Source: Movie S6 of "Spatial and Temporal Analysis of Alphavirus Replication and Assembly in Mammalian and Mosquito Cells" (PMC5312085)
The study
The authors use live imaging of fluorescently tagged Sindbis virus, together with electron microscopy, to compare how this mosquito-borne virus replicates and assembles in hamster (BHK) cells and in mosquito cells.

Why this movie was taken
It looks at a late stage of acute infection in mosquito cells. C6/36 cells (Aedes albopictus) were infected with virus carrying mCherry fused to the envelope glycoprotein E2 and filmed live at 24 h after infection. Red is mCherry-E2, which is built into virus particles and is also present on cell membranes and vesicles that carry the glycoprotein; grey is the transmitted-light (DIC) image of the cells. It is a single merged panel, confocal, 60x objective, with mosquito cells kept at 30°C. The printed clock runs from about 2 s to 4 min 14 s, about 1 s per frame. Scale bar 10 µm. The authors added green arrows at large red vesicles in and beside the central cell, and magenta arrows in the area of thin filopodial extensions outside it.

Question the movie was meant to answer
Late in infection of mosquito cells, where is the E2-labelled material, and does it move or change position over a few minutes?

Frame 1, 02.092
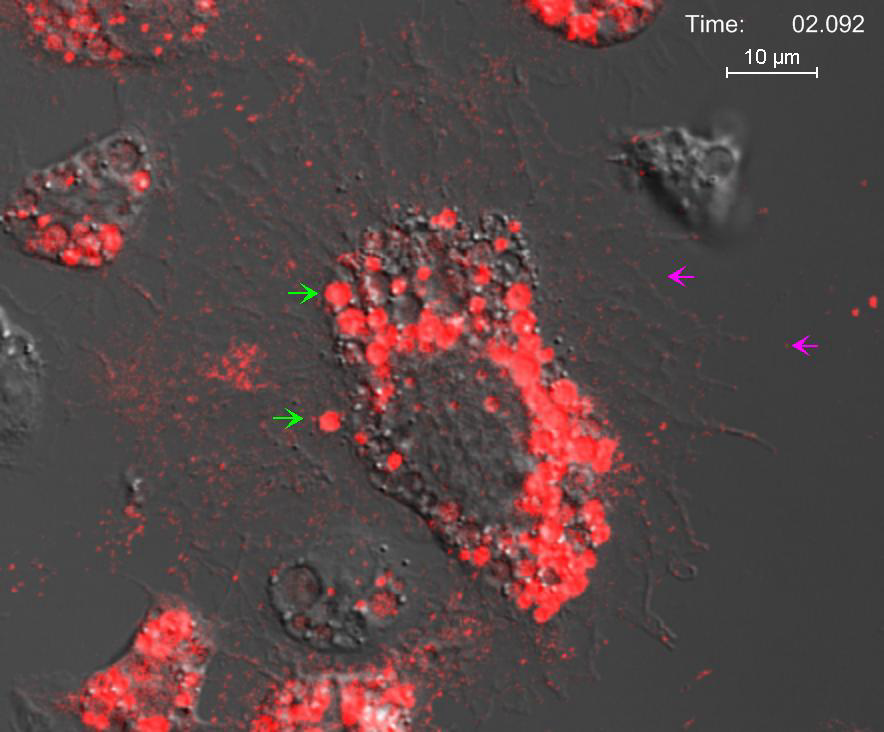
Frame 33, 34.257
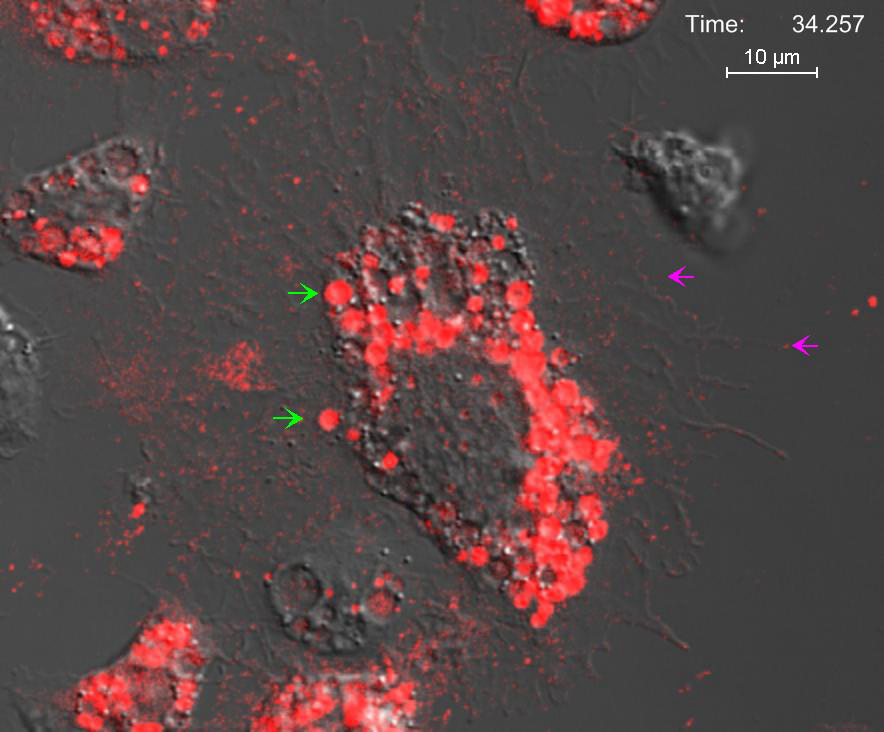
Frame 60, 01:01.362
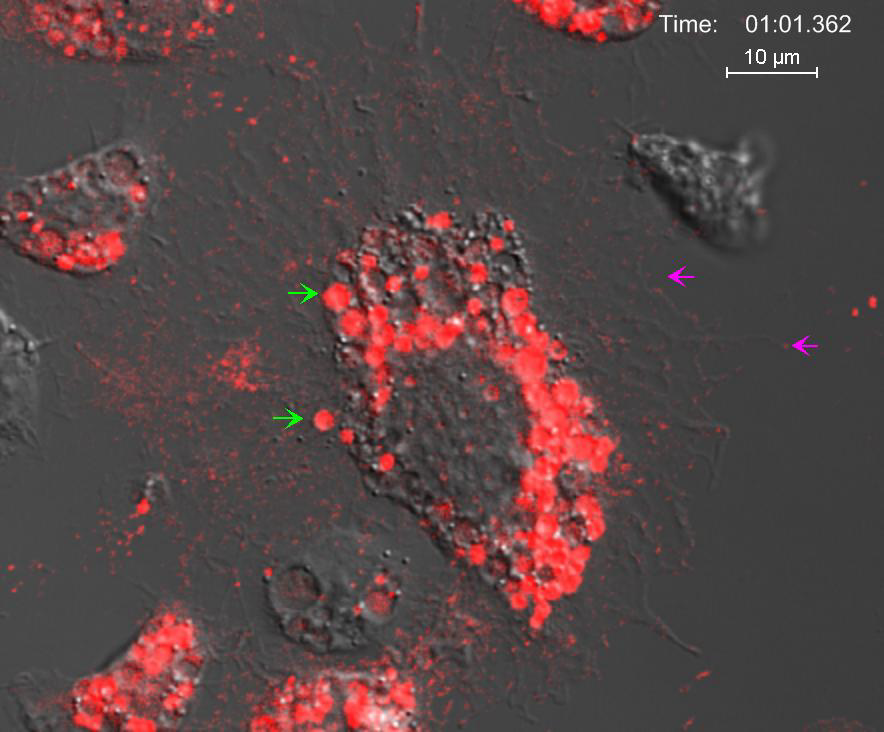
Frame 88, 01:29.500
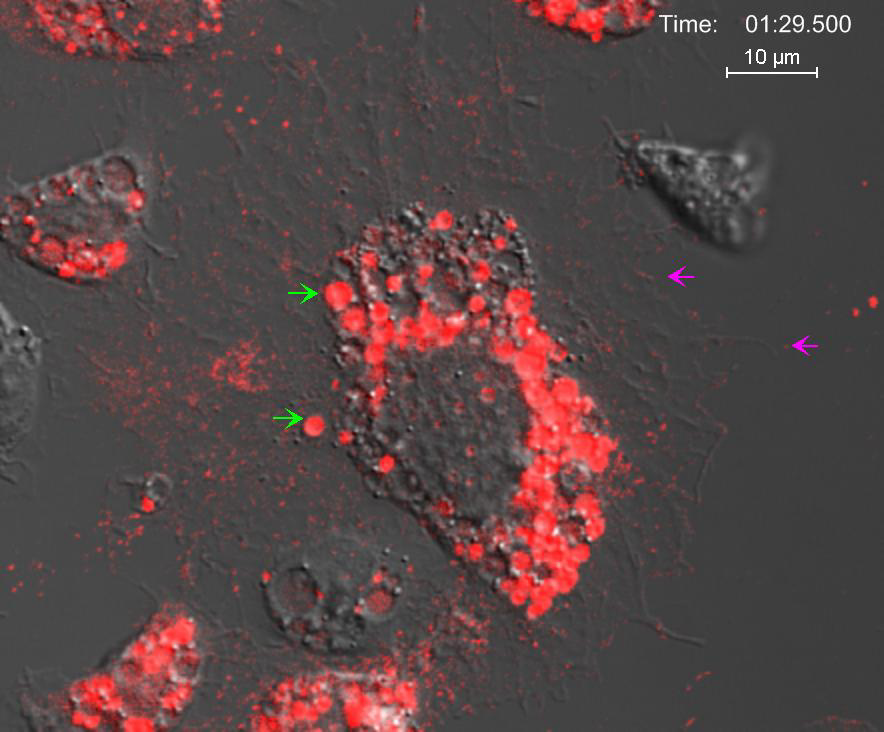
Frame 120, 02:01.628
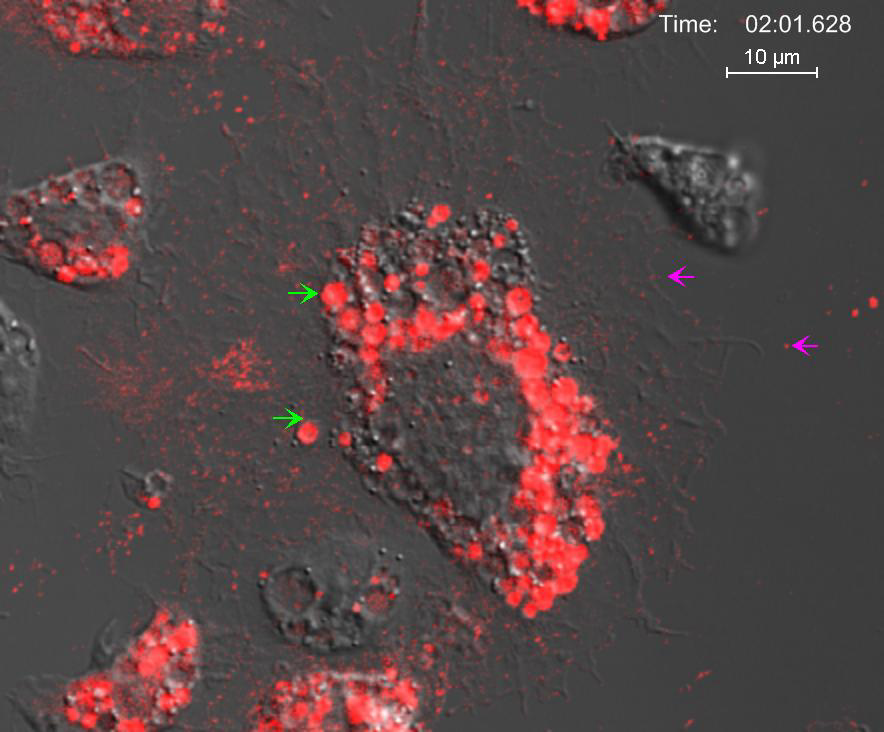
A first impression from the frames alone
The outlier is the leading end of a graded outward shift of a whole margin sector. Seen: over the whole movie the outlier moves about 4.3 µm outward, the next E2 vesicle inward about 3.2 µm, and the one behind it about 2 µm. The upper marked vesicle moves only about 0.6 µm (contact-sheet estimates). The granular edge of the thick centre bulges outward in the same sector. The notes judged these vesicles interval by interval and called the inner ones nearly stationary, but their small steps add up. Inference: displacement that grows with distance from the cell centre suggests local spreading or stretching of cytoplasm that carries embedded E2 compartments, with extra slip for the outlier. That fits better than an anchored store with one mobile vesicle, and it would make apparent E2 export partly a result of cell shape change.

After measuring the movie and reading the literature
Cell edge bulges, carrying virus-protein vesicles outward
At one edge of one infected mosquito cell, unlabelled granules and virus-protein vesicles shifted outward together as the cell body moved and bulged, but the outermost vesicle, which the authors mark as export, went further than this shift and at a different time.

Two limits come first. This movie has no membrane or cytoskeleton marker and no inhibitor, so why the margin moved is untested. And the finding rests on one sector of one cell.

The reader saw E2 vesicles on the left margin of a late-infected mosquito cell moving outward by graded amounts. The pixels confirm it: 4.6 µm for the outlying vesicle, 3.0 for the next, 2.0 for the one behind, 0.9 for the upper marked one. Fixed background moved at most 0.3 px.

The key control is material without E2. All four tracked granules seen only in transmitted light moved 2.0-2.6 µm the same way. With every named vesicle excluded, outward shift still rises toward the edge, also in the most E2-poor patches. A radial rank test, on a different axis, was not significant. Clear expansion appears in one of five sectors of this cell.

Two of the three vesicles have net shifts within the range their surroundings predict, but that range is wide, nearly ±1 µm. So shared carriage is sufficient, not proven, for them. Part of it is not bulging at all: the nucleus region and the cell rear also moved up and left.

Timing complicates this. In the first 50 frames the margin moved 0.46 µm and the outlier the same, while the next vesicle moved 1.41. In frames 51-75 the margin moved 0.15 and the outlier 1.16. Their gap therefore closed and then reopened. Step correlations between vesicles were near zero or negative. The outlier's total, 4.34 µm leftward, exceeds the predicted 2.83 ± 0.94, and until frame 121 it slid past two lamella granules that hardly moved. It is not the leading end of one stretching sheet. Whether its own motion is motor-driven or a separate local flow cannot be told.

None of three other movies repeats the outward shift. In S5 one tip vesicle moved inward 3.9 µm with margin vesicles moving 1.7-2.6 µm while the core did not follow, without an E2-negative control. S7 and S2 show little.

The paper marks these vesicles as transported to the plasma membrane; the passages and figures read do not report margin or cell-body movement. Carriage of organelles by cytoplasmic flow is known. What is left is a modest caution: in this movie, displacement of a large vacuole is not by itself evidence of export. Release of individual particles was not tested and is not refuted.

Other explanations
(1) Directed transport of the E2 vesicles (the authors' reading for the outlier). For: outlier burst, inner1's early run, slip past lamella granules. Against: E2-negative granules share the net shift, inner2 and inner1 net shifts fit the surroundings. As main driver: inner2 about 10%, inner1 about 25%, outlier about 35%. 
(2) Rigid translation of the cell only. For: nucleus and rear shift up and left. Against: 0.86 to 2.43 µm leftward gradient, persisting with vesicles held out. About 5% alone; the 0.9 µm leftward nuclear shift is roughly a third to a half of inner-vesicle motion. 
(3) Stage drift. Against: fixed patches within 0.3 px. Under 2%. A focus change through a sloping margin as a contributor, about 5%; not tested. 
(4) Outlier lies on, outside or in another cell's lamella. Not testable without a membrane marker; about 10%.

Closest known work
PMC11094012 (opened, passages), nearest: review stating that organelles can be moved by advection in cytoplasmic flow, for example from rear contraction. Same: the principle. New here: a measured shared shift of E2 vacuoles and E2-negative granules at one margin of one infected mosquito cell, with an outlier exceeding it. 
PMC4690852 (opened, passages): same mCherry-E2 virus in BHK cells, E2 vesicles said to traffic to the plasma membrane; no cell-frame correction in passages seen. 
PMC5312085 (source, opened): marks the outlier as transport toward export. 
PMC6125338 and PMC5688094 (not opened; search openings only): vesicle fluctuations in fibroblasts, and vesicle motion with advection in fly oocytes.

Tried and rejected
The first stretch fit included patches on the two inner vesicles, so its claim to predict them was circular; it was replaced by the held-out fit, and its narrow confidence interval of the mean by a prediction range. Step correlations between vesicles were near zero or negative; lagged correlations rest on few points and are not used. The radial rank test was not significant. Lamella-granule tracks are rejected after frame 121, when the outlier touches them. A three-movie script returned no output and was rerun in parts. S5 'stalk' and second-tip tracks may have swapped identity and are not used. About 42% of the main-movie patches failed the forward-backward and match filter (591 of 1020 kept).

